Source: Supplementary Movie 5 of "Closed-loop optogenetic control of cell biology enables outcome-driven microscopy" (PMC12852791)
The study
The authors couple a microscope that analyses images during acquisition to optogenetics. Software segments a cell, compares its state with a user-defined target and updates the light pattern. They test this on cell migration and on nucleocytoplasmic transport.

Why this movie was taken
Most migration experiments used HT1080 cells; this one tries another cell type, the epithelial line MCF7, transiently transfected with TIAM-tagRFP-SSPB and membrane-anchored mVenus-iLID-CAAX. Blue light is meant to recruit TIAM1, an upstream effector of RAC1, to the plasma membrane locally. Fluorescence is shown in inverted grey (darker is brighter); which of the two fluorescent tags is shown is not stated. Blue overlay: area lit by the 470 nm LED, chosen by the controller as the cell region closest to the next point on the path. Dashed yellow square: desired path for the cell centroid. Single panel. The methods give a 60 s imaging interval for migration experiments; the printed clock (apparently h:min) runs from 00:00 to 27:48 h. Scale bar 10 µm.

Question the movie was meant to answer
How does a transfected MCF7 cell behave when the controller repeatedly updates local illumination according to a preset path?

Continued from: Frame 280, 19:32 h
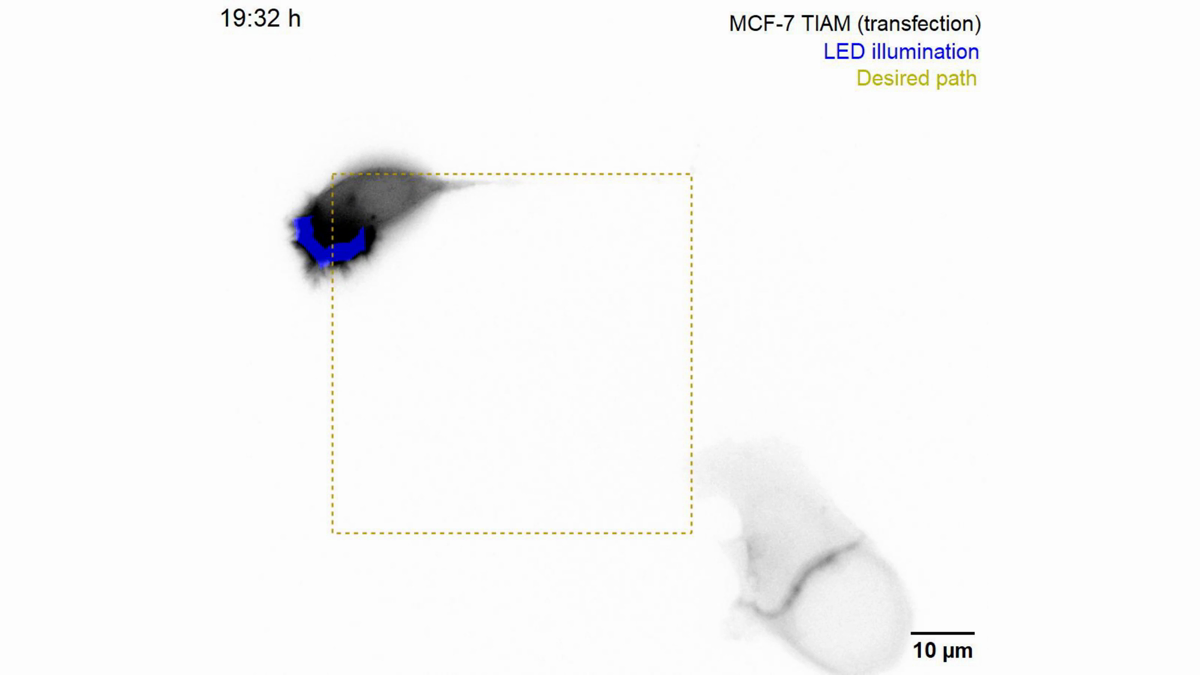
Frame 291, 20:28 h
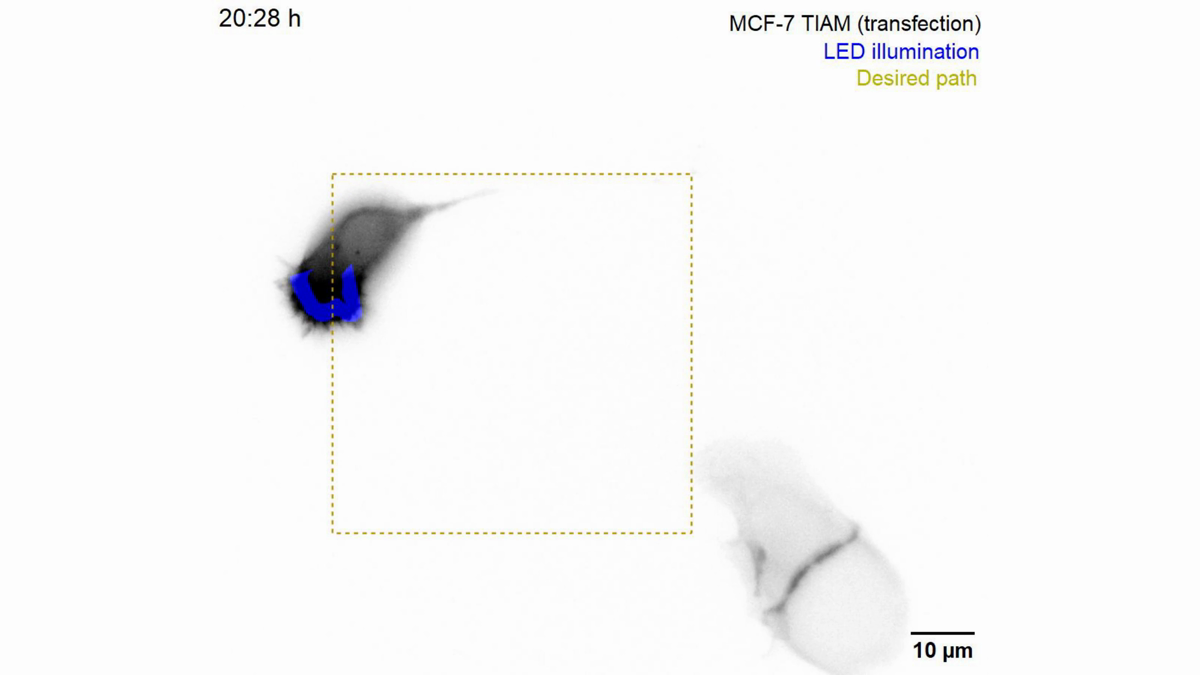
The steered cell consolidates its turn: the front keeps advancing along the path's second side, and the rear now begins to follow. The lit front gains roughly 9 µm in 56 minutes, nearly its earlier pace, with little progress around 19:52–19:56 and its fastest stretch after 20:16. The probable nucleus and base of the tail shift diagonally by about 5–7 µm, swinging the long axis toward the new side. The thin tail tilts off the old side, so its end is probably only weakly attached. Tension through the cell body probably realigns a rear that contracts behind the redirected front.

Spikes shorten and the edge becomes smoother by 20:08, then spikes reappear as the front speeds up. Dense reporter stays confined to the front, consistent with renewed TIAM1 recruitment and RAC1 activity. Holding the new heading under continued light strengthens the case for steering, although persistence could now maintain it.

The round cell covered by the unlit neighbour shows no division; the seam straightens as the labelled neighbour's margin folds.

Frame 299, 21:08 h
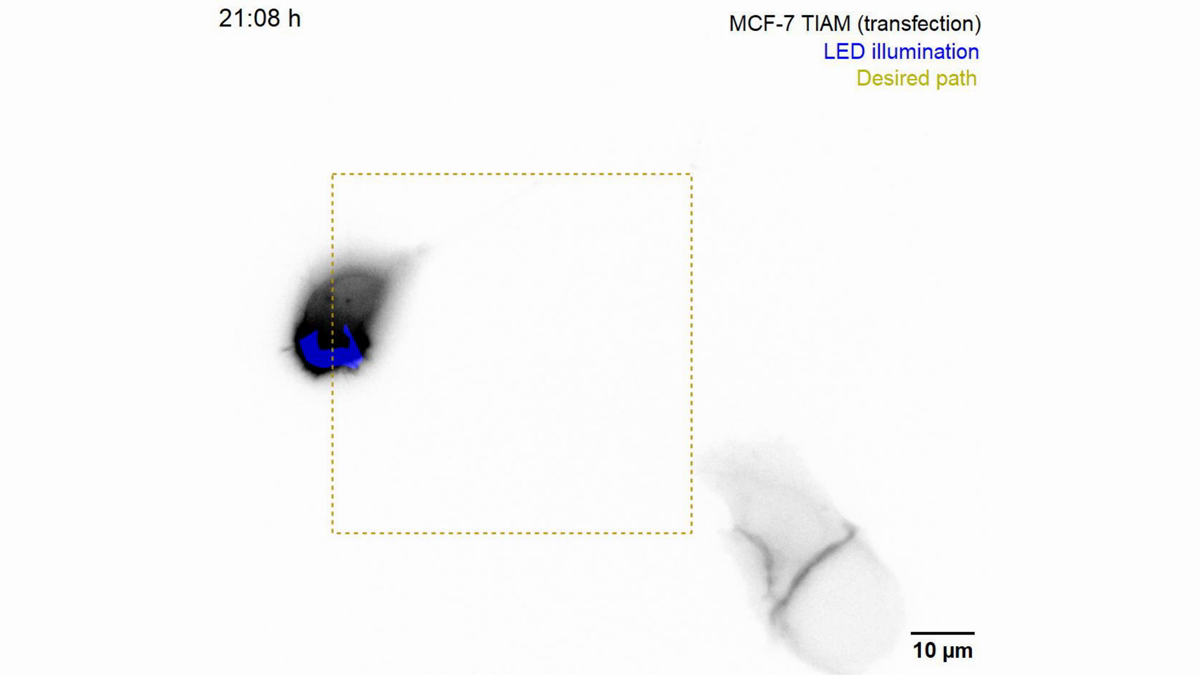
The steered cell's rear has caught up with its turn, so it now travels along the second side of the path as one unit. In 40 minutes the lit front gains about 8 µm and the back of the body about 10 µm. The cell therefore becomes shorter and swings closer to the new direction, and the body reaches about 13 µm per hour, clearly faster than on the first side. The probable nucleus advances almost evenly, and the tail shortens as its tip is pulled in by over 10 µm. This fits sustained contraction behind the front and supports my guess that the tail was weakly attached, although a faint thread, probably a retraction fibre, remains behind.

The spikes flare around 20:32, then mostly shorten as the front becomes a blunt, dense cap. Advance therefore does not depend on long spikes; broader RAC1-driven actin growth probably carries it, but persistence could contribute.

In the unlit, labelled neighbour, the margin fold lengthens into a curved, dense line beside the pale round cell it covers, which does not divide.

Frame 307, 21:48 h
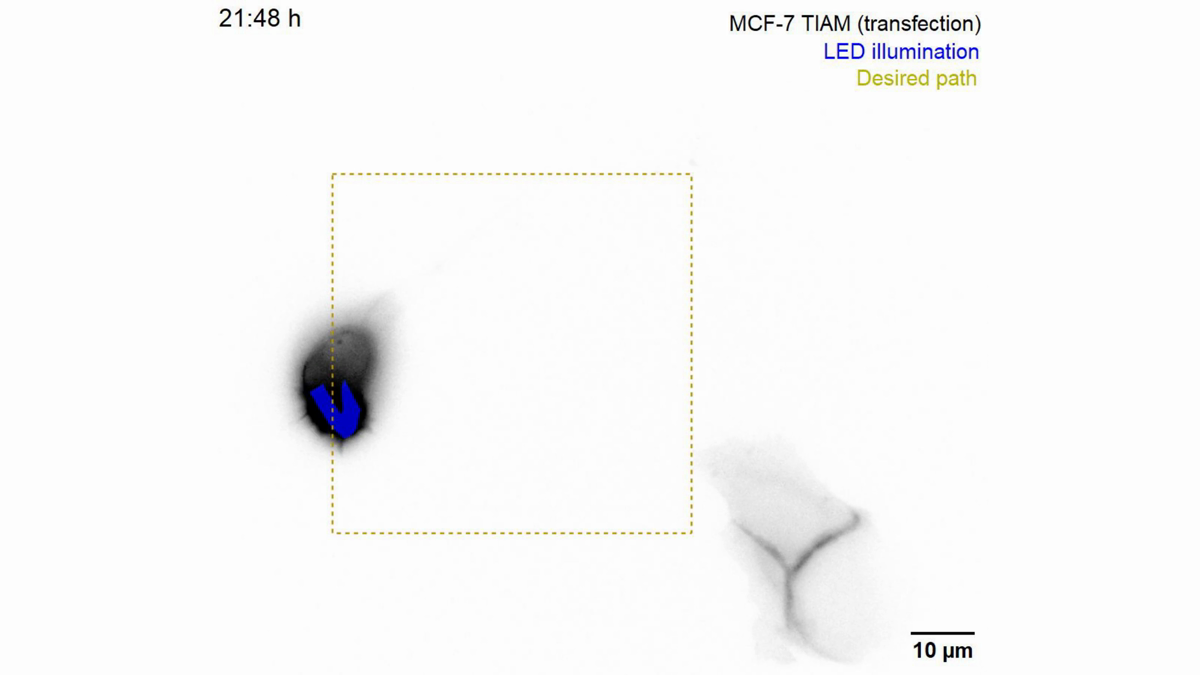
The steered cell sustains its fastest run, about 14 µm per hour along the path's second side, with front and body in step and a tail that catches up late. Its lit front gains about 10 µm in 40 minutes, quickest after 21:40, and the probable nucleus follows by about 9 µm. The tail tip lags until about 21:20, then is drawn in sharply from 21:32, probably as its adhesions weaken under contractile pull. A faint thread, probably a retraction fibre, persists. Reporter stays densest at the front, consistent with continued TIAM1 recruitment. As the lit strip shifts inward, the front narrows and its tip moves from outside the path onto it. Such correction favours steering over straight persistence, but the shift is small.

The unlit neighbour's membrane reorganises: the curved fold and the seam converge and zip into a Y, while a dim area appears beside its stem. That area is probably a new lamella of the labelled cell flanking the round cell it covers, with the Y marking folded membrane, although a contact with another dim cell could look similar. The pale round cell flattens against the stem, with no visible cleavage.

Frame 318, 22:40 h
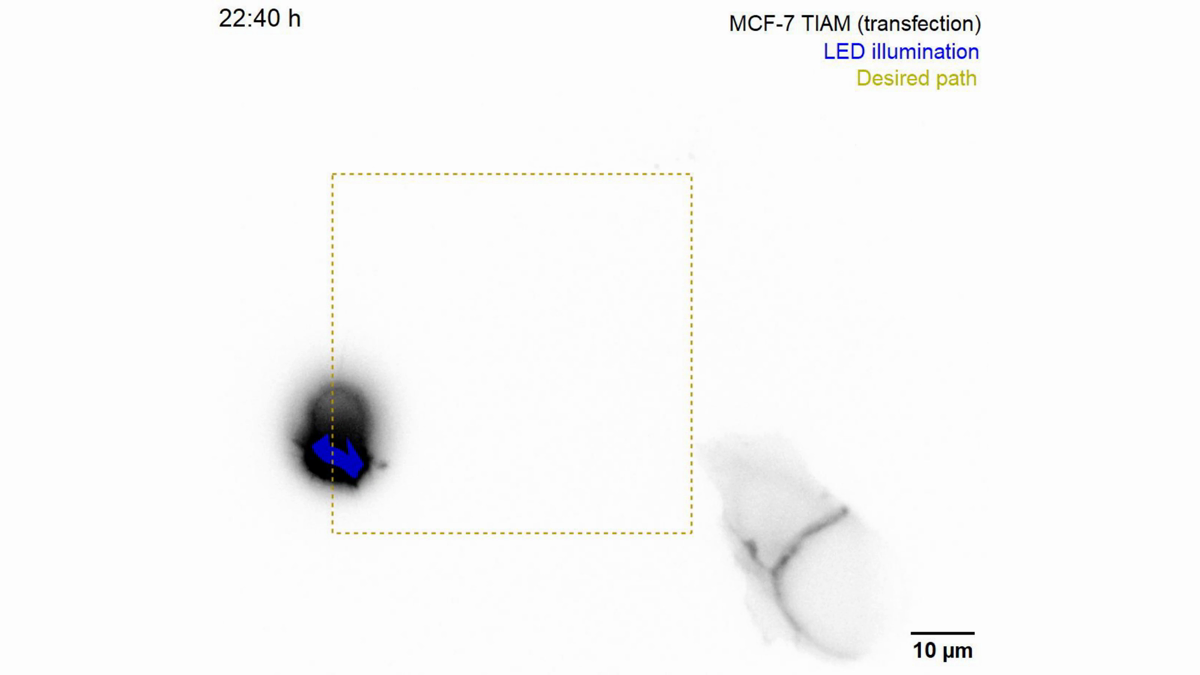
The steered cell pulls in its tail and becomes a compact, short crawler, still moving along the path's second side. The tail shortens into the body by 21:56 and the long axis lines up with the path by 22:08, probably because contraction no longer pulls against the skewed rear attachment. Front and rear then advance together, gaining about 7 and 8–9 µm in 52 minutes, slower than the previous run. The broader halo suggests a thicker, less spread cell.

By 22:32 the dense front has widened and extends a pointed protrusion from the flank facing the next side, where the light also concentrates. It folds back by 22:40, leaving a small remnant, probably an adherent tip. Local RAC1 activation may be starting the second turn, but a protrusion nearer the target could itself have attracted the light.

The labelled neighbour's left fold shortens and gathers a dense knot, while the Y's stem lengthens into an arc around the pale round cell, as its lamella spreads along that side. No division is seen.

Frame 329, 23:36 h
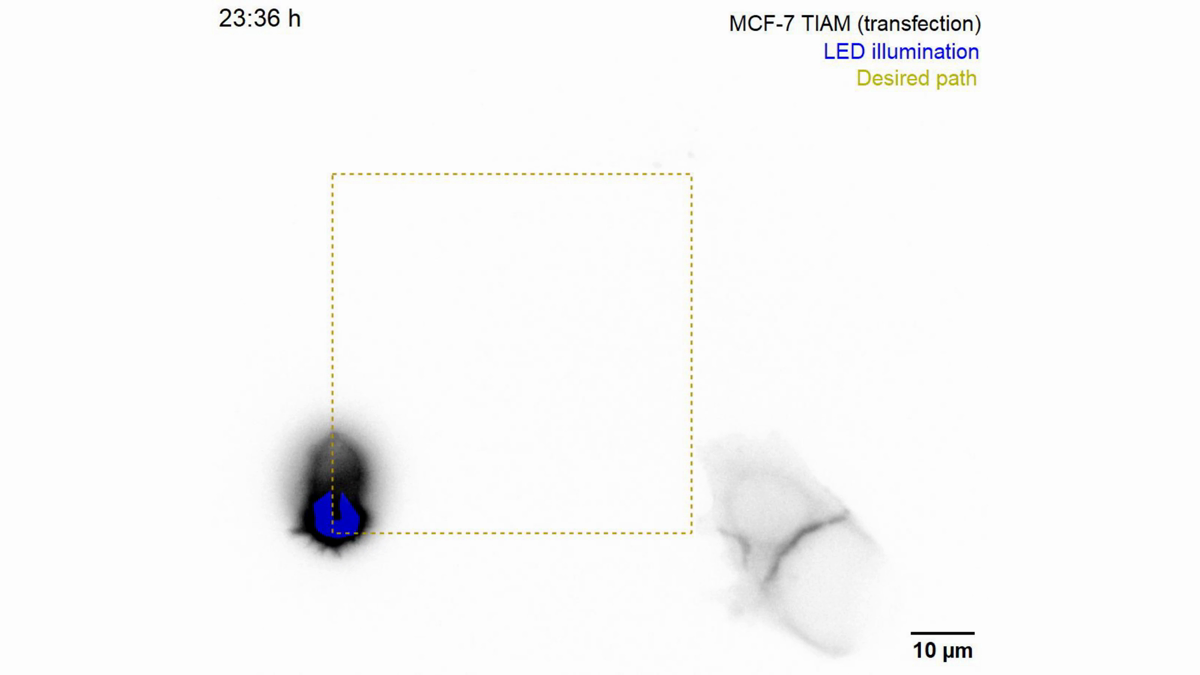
The steered cell has not begun its second turn; it keeps crawling along the path's second side until its front crosses the corner. The pointed protrusion on the flank facing the next side leaves no lasting lobe, and its remnant is gone by 22:52, so my suggestion that it was starting the turn was premature. The light, first biased to that flank, becomes nearly symmetrical around the front by 23:16. RAC1 input was therefore probably too central to favour either side.

The front gains about 9–10 µm in 56 minutes, slowing slightly before 23:28, while the rear follows steadily by about 8 µm, suggesting continued coupling of actin growth to rear contraction. By 23:36 short spikes fringe the front, and one points away from the next side, so protrusion still explores off-target directions.

In the unlit neighbour, the dense line bordering one side of the pale round cell fades while the seam with its own body persists, and a dim lobe spreads beside it. The labelled membrane on that side is probably loosening or unfolding.

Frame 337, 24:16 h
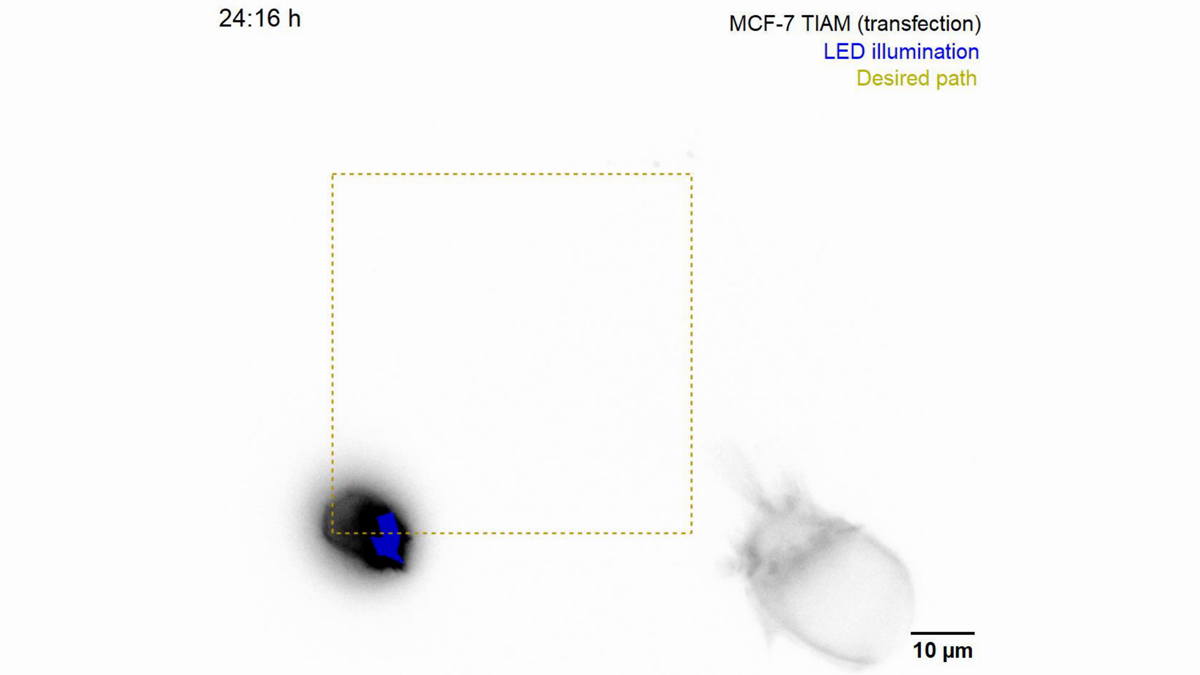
The steered cell now starts its second turn, again by pivoting the front it already has. The light is still central at 23:40 but lies toward the next side by 23:48, and by 23:52 the dense front has also swung that way and the off-target spike has gone. By 24:16 the front reaches about 6 µm farther along the third side, ending in a pointed protrusion, while gaining about 4 µm along the old heading. Renewed TIAM1 recruitment probably shifts RAC1 activity to the lit flank. A second turn matching the path makes a chance turn less likely, although light and front shift too close together to show which led. The rear still follows the old side by about 8 µm, so the body shortens and points diagonally.

Between 24:00 and 24:12 the unlit, labelled neighbour contracts abruptly, leaving retraction fibres, and its sharp seam becomes a broad, diffuse band. The pale round cell it covers becomes a smooth oval. Contraction has probably begun to pull the draped membrane back; no division is seen.

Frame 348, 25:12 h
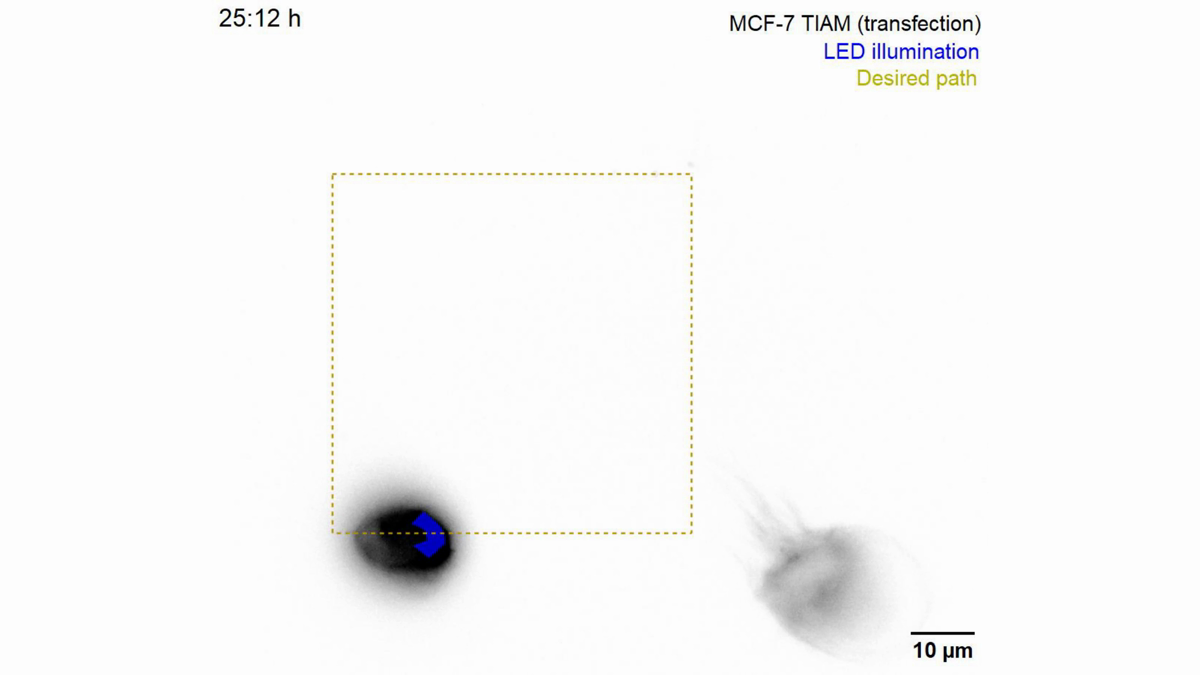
The steered cell completes its second turn and now travels along the third side of the path, with its rear following almost at once. The lobe still pointing along the old heading swells until 24:28, then is drawn in by 24:36. The long axis swings from diagonal to nearly parallel with the path by about 25:00. Reporter stays densest at the lit end, so renewed TIAM1 recruitment probably holds RAC1 activity there while the off-axis lobe loses support. Front and rear gain about 6–7 and 5–6 µm in 56 minutes, slower than earlier runs, with the front quickest after 25:00. Realignment is faster than after the first turn, probably because this short body has no anchored tail to swing round.

The unlit, labelled neighbour keeps contracting from lengthening retraction fibres. The oval loses its sharp outline from 24:48 as diffuse reporter gathers in the contracting body, leaving a faint arc. The cell is probably pulling its thin membrane off the round, nearly unlabelled cell. Its total signal rises slightly rather than falls, which argues against lysis.

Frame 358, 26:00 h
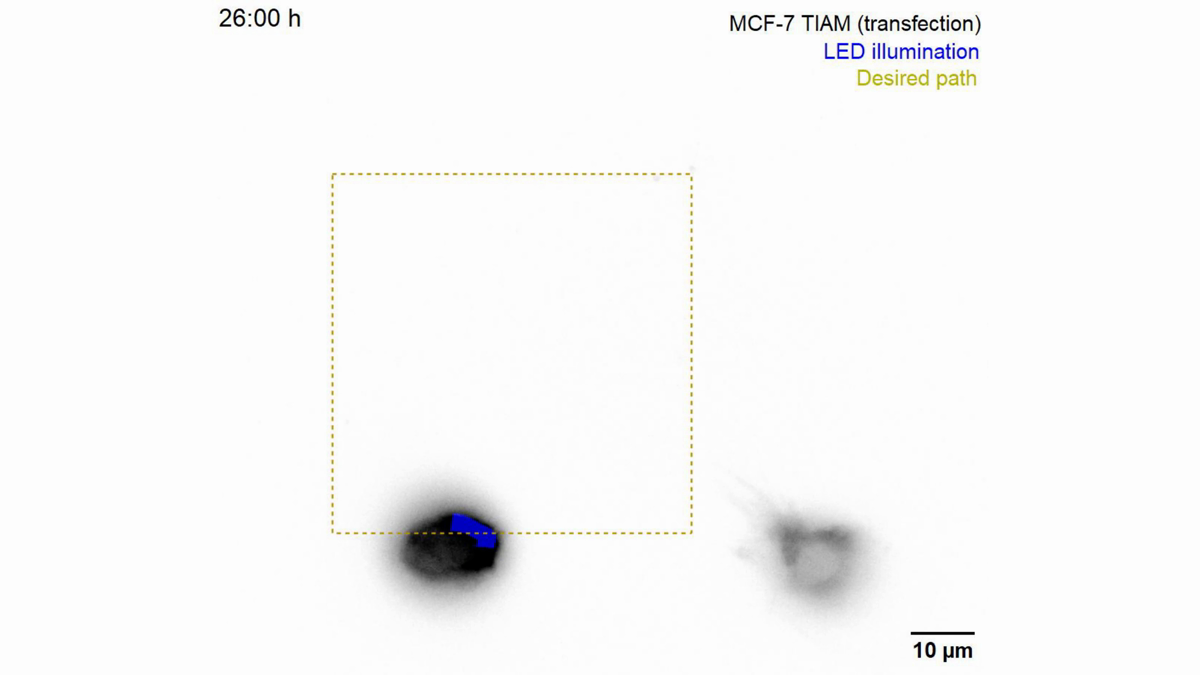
The steered cell speeds up along the third side of the path, with front and rear each gaining about 7 µm in 48 minutes. The front moves fastest from about 25:36, when it stretches into a point with a small spike at its tip by 25:48. By 26:00 the spike has gone and the front is blunt, while the rear is drawn in by about 2.5 µm in eight minutes, its quickest step. Myosin contraction is probably releasing tension built up by the advancing front. The body also drifts about 1 µm farther outside the path, to roughly 2 µm, and the light moves onto the flank facing it. The front tip has only just begun to tilt that way, so RAC1-driven correction is not yet shown.

The unlit, labelled neighbour shrinks steadily, losing its faint arc and most of its retraction fibres, leaving a dense wedge around one pale round disc, probably its nucleus. A very faint ring persists outside it, as expected if the round, nearly unlabelled cell it had covered is still there. The labelled cell has probably rounded up and lost much of its adhesion, whether by contraction or declining health.

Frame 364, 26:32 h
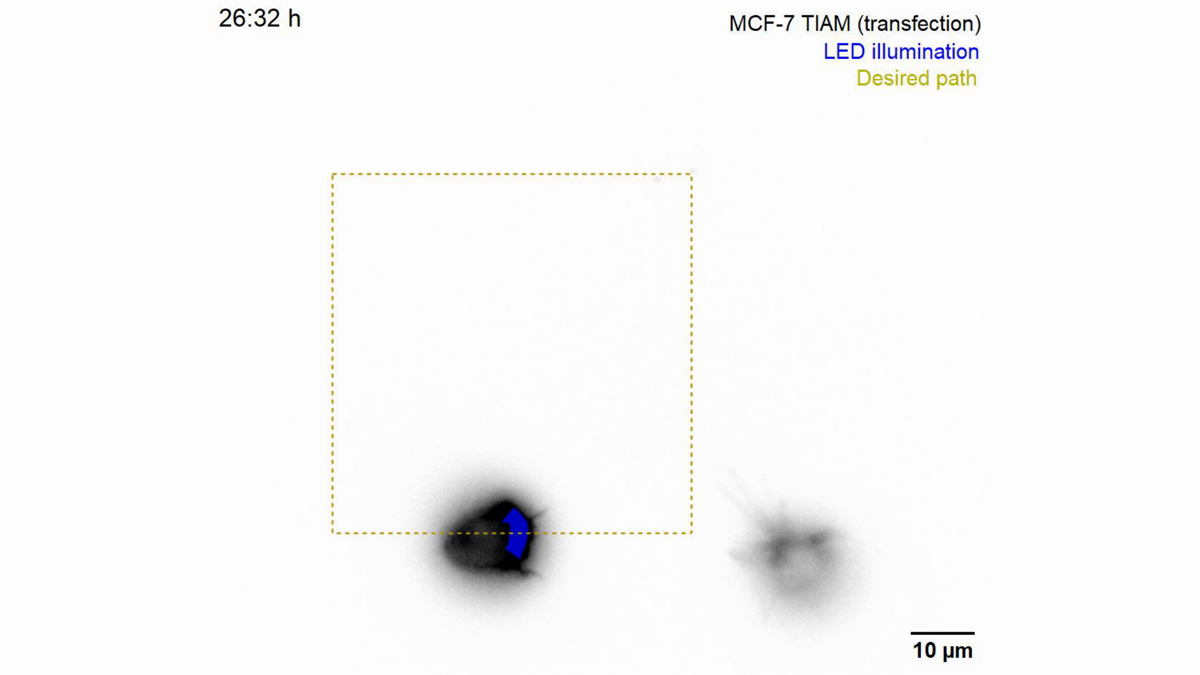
The steered cell partly corrects its drift off the third side of the path while still crawling along it. Its lit flank bulges about 2 µm back toward the path by 26:16, and the body follows by roughly 1–2 µm, though it stays about 1 µm outside. The light has shifted toward the front by 26:08 and flickers between central and path-facing positions after 26:16. That fits TIAM1 recruitment driving RAC1-dependent growth on the lit flank, though a correction this small could be chance.

Front and rear gain about 6 and 7 µm in 32 minutes, among its fastest stretches, so the cell shortens into a wedge with a broad, dense front and narrow rear. A spike on the flank at 26:16 folds back within minutes; by 26:32 new spikes flare from both ends of the front, so neither side dominates and no turn has begun.

The unlit remnant shifts about 3 µm toward the steered cell and shows pointed processes as well as fibres. It therefore remains attached, whether actively contracting or passively pulled.

